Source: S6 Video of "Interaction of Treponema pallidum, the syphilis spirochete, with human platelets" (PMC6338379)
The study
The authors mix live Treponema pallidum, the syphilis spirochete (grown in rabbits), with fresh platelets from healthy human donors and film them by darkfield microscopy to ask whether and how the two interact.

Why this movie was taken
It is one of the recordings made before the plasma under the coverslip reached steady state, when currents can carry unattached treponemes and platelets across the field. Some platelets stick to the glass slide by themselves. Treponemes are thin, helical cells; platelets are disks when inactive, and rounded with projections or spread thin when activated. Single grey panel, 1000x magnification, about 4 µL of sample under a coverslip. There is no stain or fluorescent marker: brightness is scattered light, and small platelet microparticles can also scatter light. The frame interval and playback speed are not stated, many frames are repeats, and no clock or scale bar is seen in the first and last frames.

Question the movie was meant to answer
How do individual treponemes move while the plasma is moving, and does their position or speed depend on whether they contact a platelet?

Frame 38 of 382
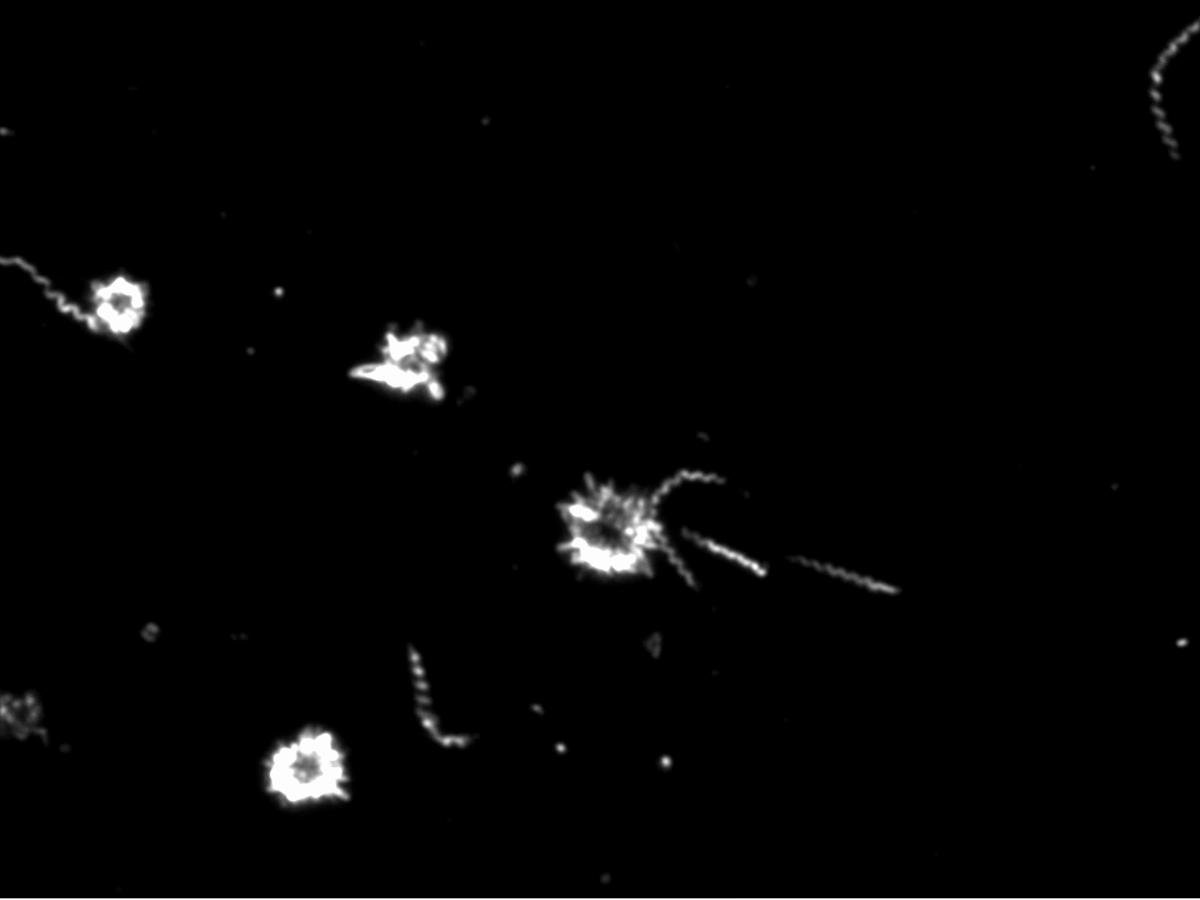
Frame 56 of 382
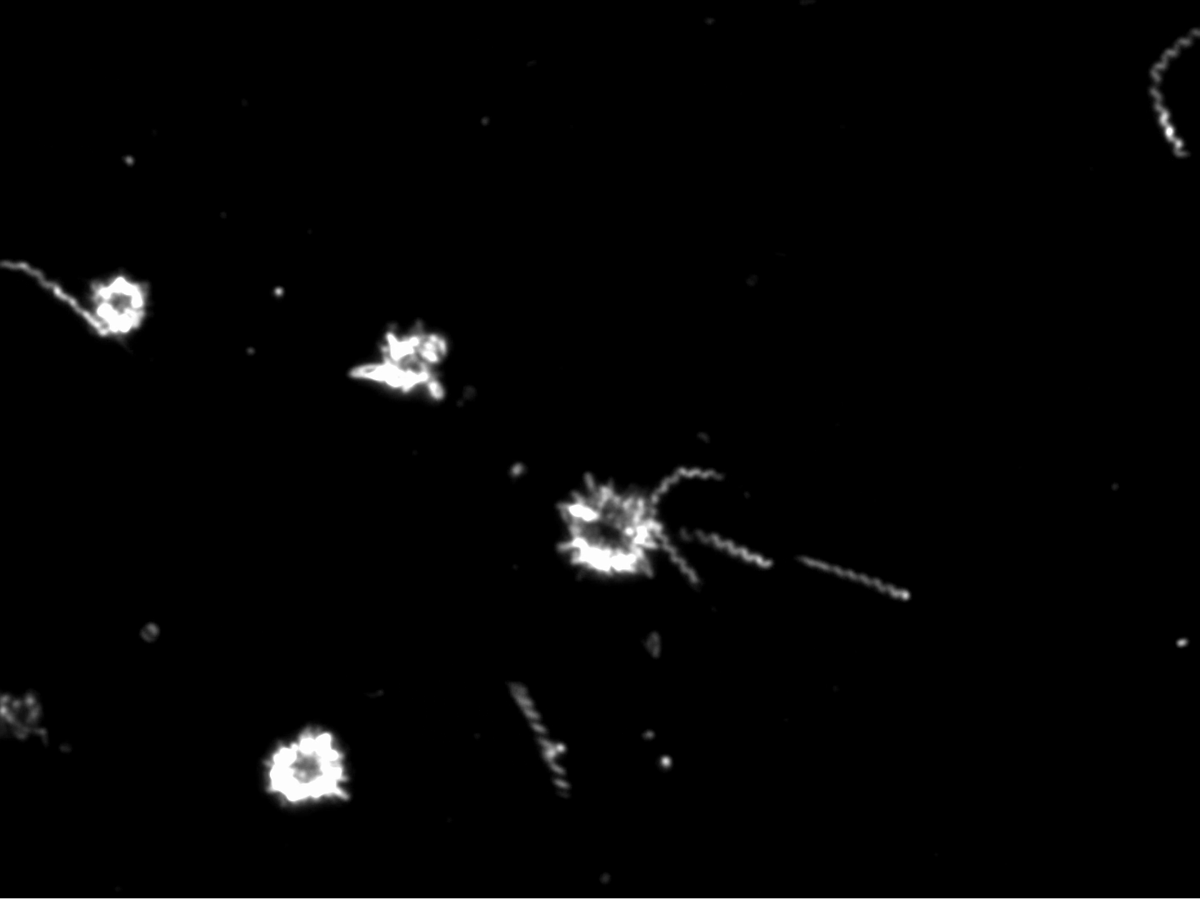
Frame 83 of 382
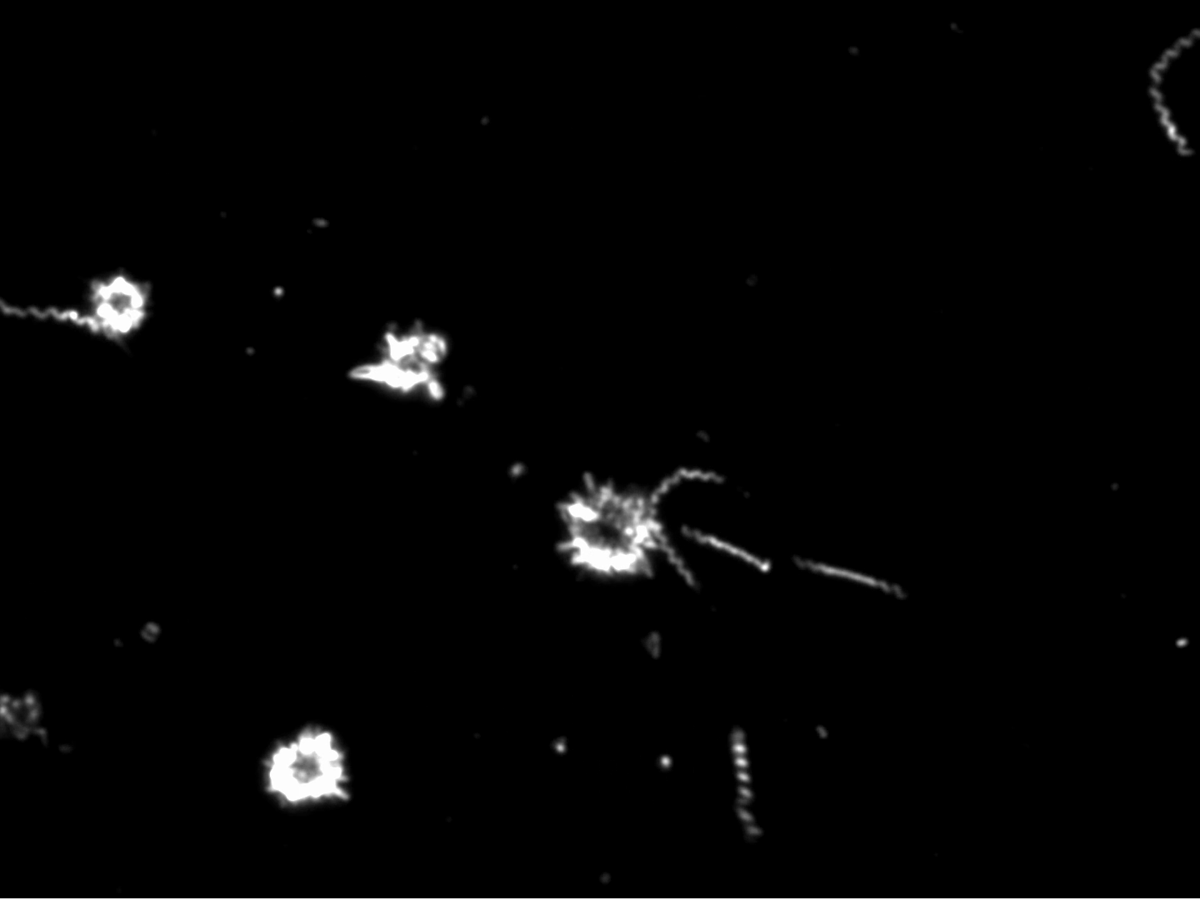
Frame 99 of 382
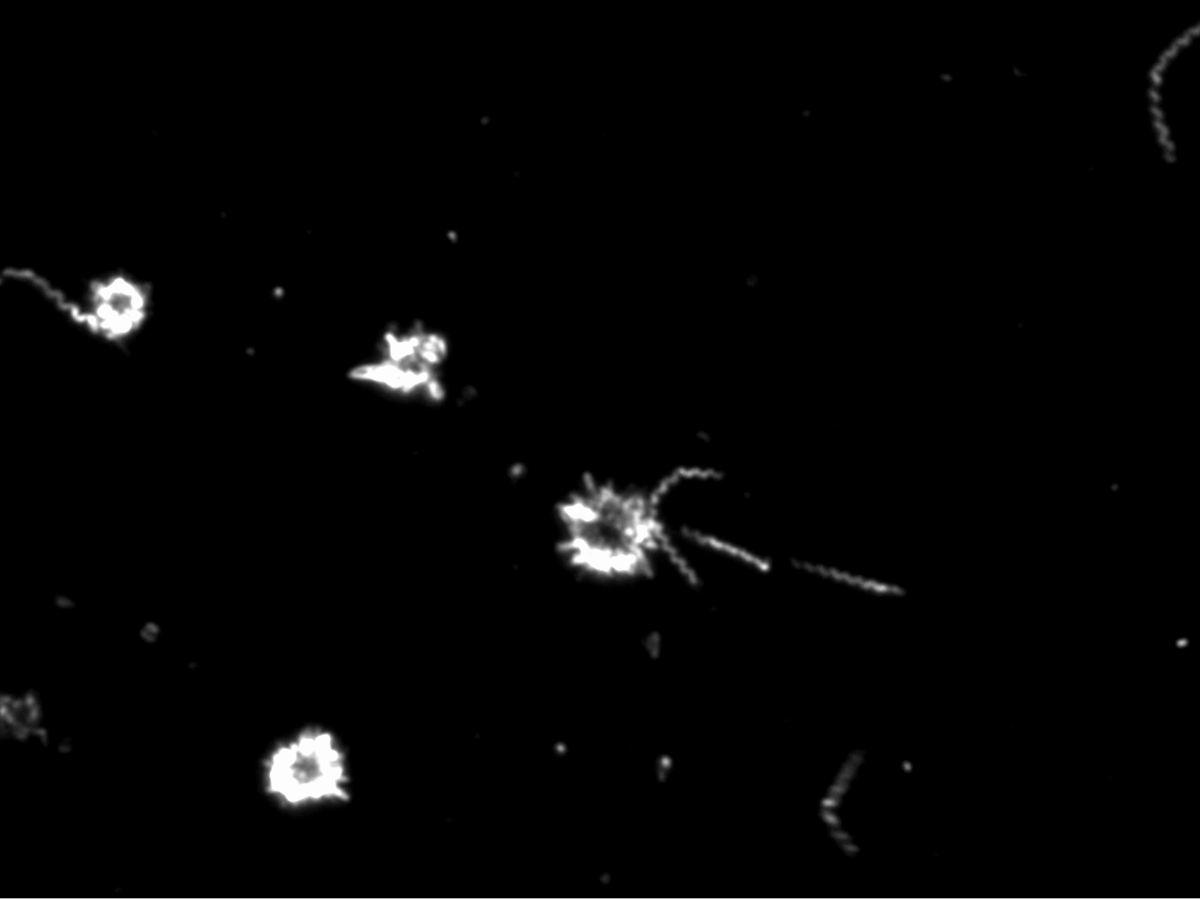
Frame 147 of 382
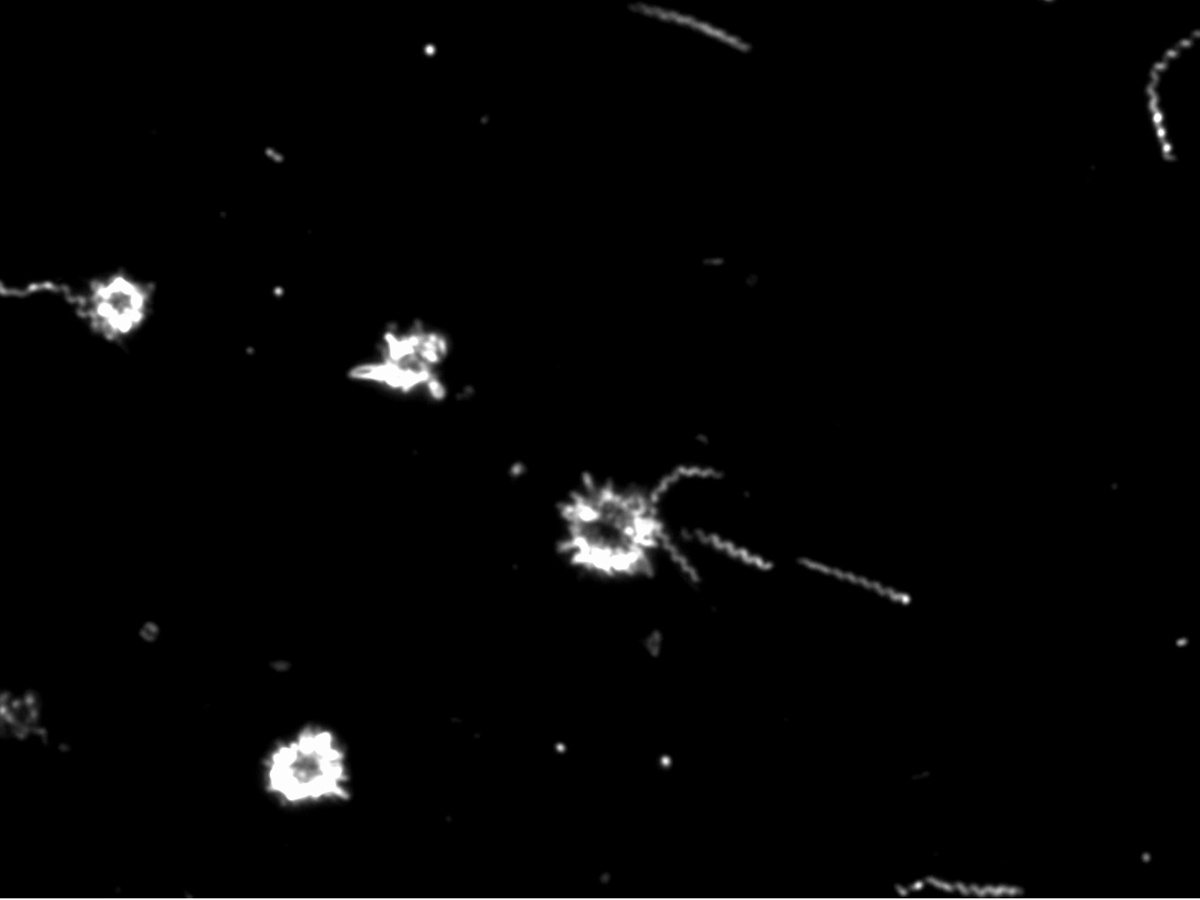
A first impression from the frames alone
One platelet contact passes through end-hold, sliding, stall, slip and release, acting as a moving brake. Seen: the cell's end stays at the platelet margin while free cells drift past. Its body then slides under the platelet (about 171-203), nearly stops (203-221), slips until only a hooked rear remains (235-239), and is clear by 248. The contact point travels along most of the bacterium. Known: Borrelia burgdorferi under flow shows dragging and pausing adhesion. Inference: weak bonds turning over along the body, or adhesins mobile in the fluid outer membrane, would give a processive contact and not one fixed anchor. Snagging of a helical body on platelet spikes is the main alternative. The lack of a forward jump at release suggests that the last bonds carried little load.

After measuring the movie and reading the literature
Syphilis bacterium slides along a platelet, braking
In one filmed event, a syphilis bacterium in a current was held for about five seconds at a platelet stuck to the slide, then slid past it, almost stopped with the contact more than halfway along its body, and slipped free; why it held and let go is untested.

First the limits: this is one cell and one event. No blocker, killed cell, inert bead or depth imaging tests the cause, and sampling is too coarse to look for pauses at the helix pitch.

A treponeme drifting in from the left meets a small platelet fixed to the slide. From frame 18 to 172 its front stays at the platelet margin while its outer body swings. Free objects travel 6.5-7.0 px/frame in that period, so an unattached cell would have gone about 1000 px.

At 172-174 the front tip appears past the lower margin and the body slides. The front tip slows gradually, 3.6, 2.7, then 1.7 px/frame, until both tips stand still from 211 to 221. The current had not paused: in those frames an upper free treponeme moved 7.3 px/frame. The body then slips, keeps a hooked rear by the platelet until about 239, and drifts away at 5.1 px/frame. By chords, the contact lies near the front at 174, 61% back during the stall and 93% back by 239, so it sweeps nearly the whole body.

The same cell passed platelet 2 with only mild slowing, and slowed without stalling beside platelet 3 and its bound treponeme. The full sequence is therefore 1 of 3 passages. File frames jitter by about one, so single large steps are not read as jumps.

Two points of the first reading change. The full stop is shorter than stated. Speed does rise at final release, from 3.85 to 5.12, so the rear contact still cost about a quarter of the speed; an inertial jump is not expected at this scale (established physics).

Short-lived bonds along the body are my preferred cause, an inference. Snagging on platelet spikes is not excluded. Heat-treated cells of similar shape bind less, but not significantly so at 1 hour, and heat also stops motility. Swimming alone, 0.65 against about 8.7 µm/s, is too slow to hold the cell. 'Under' the platelet is not shown.

All five other movies were viewed as sampled frames; none tests this under flow. In S2 a body passes through a platelet contact before leaving.

The paper uses this same cell in Fig 6 and reports only its average slowing; S3 and S4 Tables and S6 Fig add ratios. Dragging along much of the body is known for Borrelia on vessel walls. What remains new is a finer record of one reported event.

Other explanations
1. Snagging of the helix on platelet spikes (about 28%). For: the margin is spiky, the slide runs along it, the rear leaves hooked, slowing recurs at spiky platelet 3 beside a bound treponeme. Against: only indirect, the lower binding of heat-treated cells, with the limits above. Not excluded.
2. Active swimming as the main hold (about 10%; may assist any other). For: the held cell swings vigorously. Against: free swimming in plasma is 0.65 µm/s against about 8.7 µm/s of drift.
3. Overlap without contact, or slower flow beside the platelet (about 5%). For: mild slowing at platelet 2; no depth information. Against: a 154-frame hold, which nearness to platelet 2 did not produce.
4. Frame-repeat or focus artefact (about 2%). Against: free cell and global drift continue through the stall. Focus changes near 185-199 and 261-275, outside 211-221.

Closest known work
Nearest on behaviour: PMC2542414 (opened, passages): Borrelia burgdorferi in mouse vessels shows tethering, dragging (adhering along much of the length and creeping) and stationary adhesion. Same: slow movable contact under flow. Differs: species, endothelium; no contact-position record in what I read.
PMC5431505 (opened, passages): dragging is untethered, under one cell length per adhesion event; T. pallidum Tp0751 expressed in Borrelia supports endothelial interaction under shear. Differs: other host cell, calibrated flow.
PMC6338379 (source, opened): same cell, average slowing only.
PMC7419657 (search listing only): Leptospira crawling on cells.
Left as new: a within-event record, n = 1, of where the platelet contact lies on a live treponeme while it slows, stalls and slips.

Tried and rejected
Stall as repeated frames: rejected. Current dropping during the stall: rejected, upper free treponeme 7.3 px/frame in 211-221. Pitch-locked ratcheting: untestable; pitch about 19 px on one section, script failed on the next. First tip detector picked up static spikes, replaced. The large step at 230-231 as a real jump: not kept, clock jitter. Suspected backward movement of the body during the hold: open, rear runs off-field. Repeat at platelet 3: slowing only, and the neighbouring bound treponeme confuses the contact.

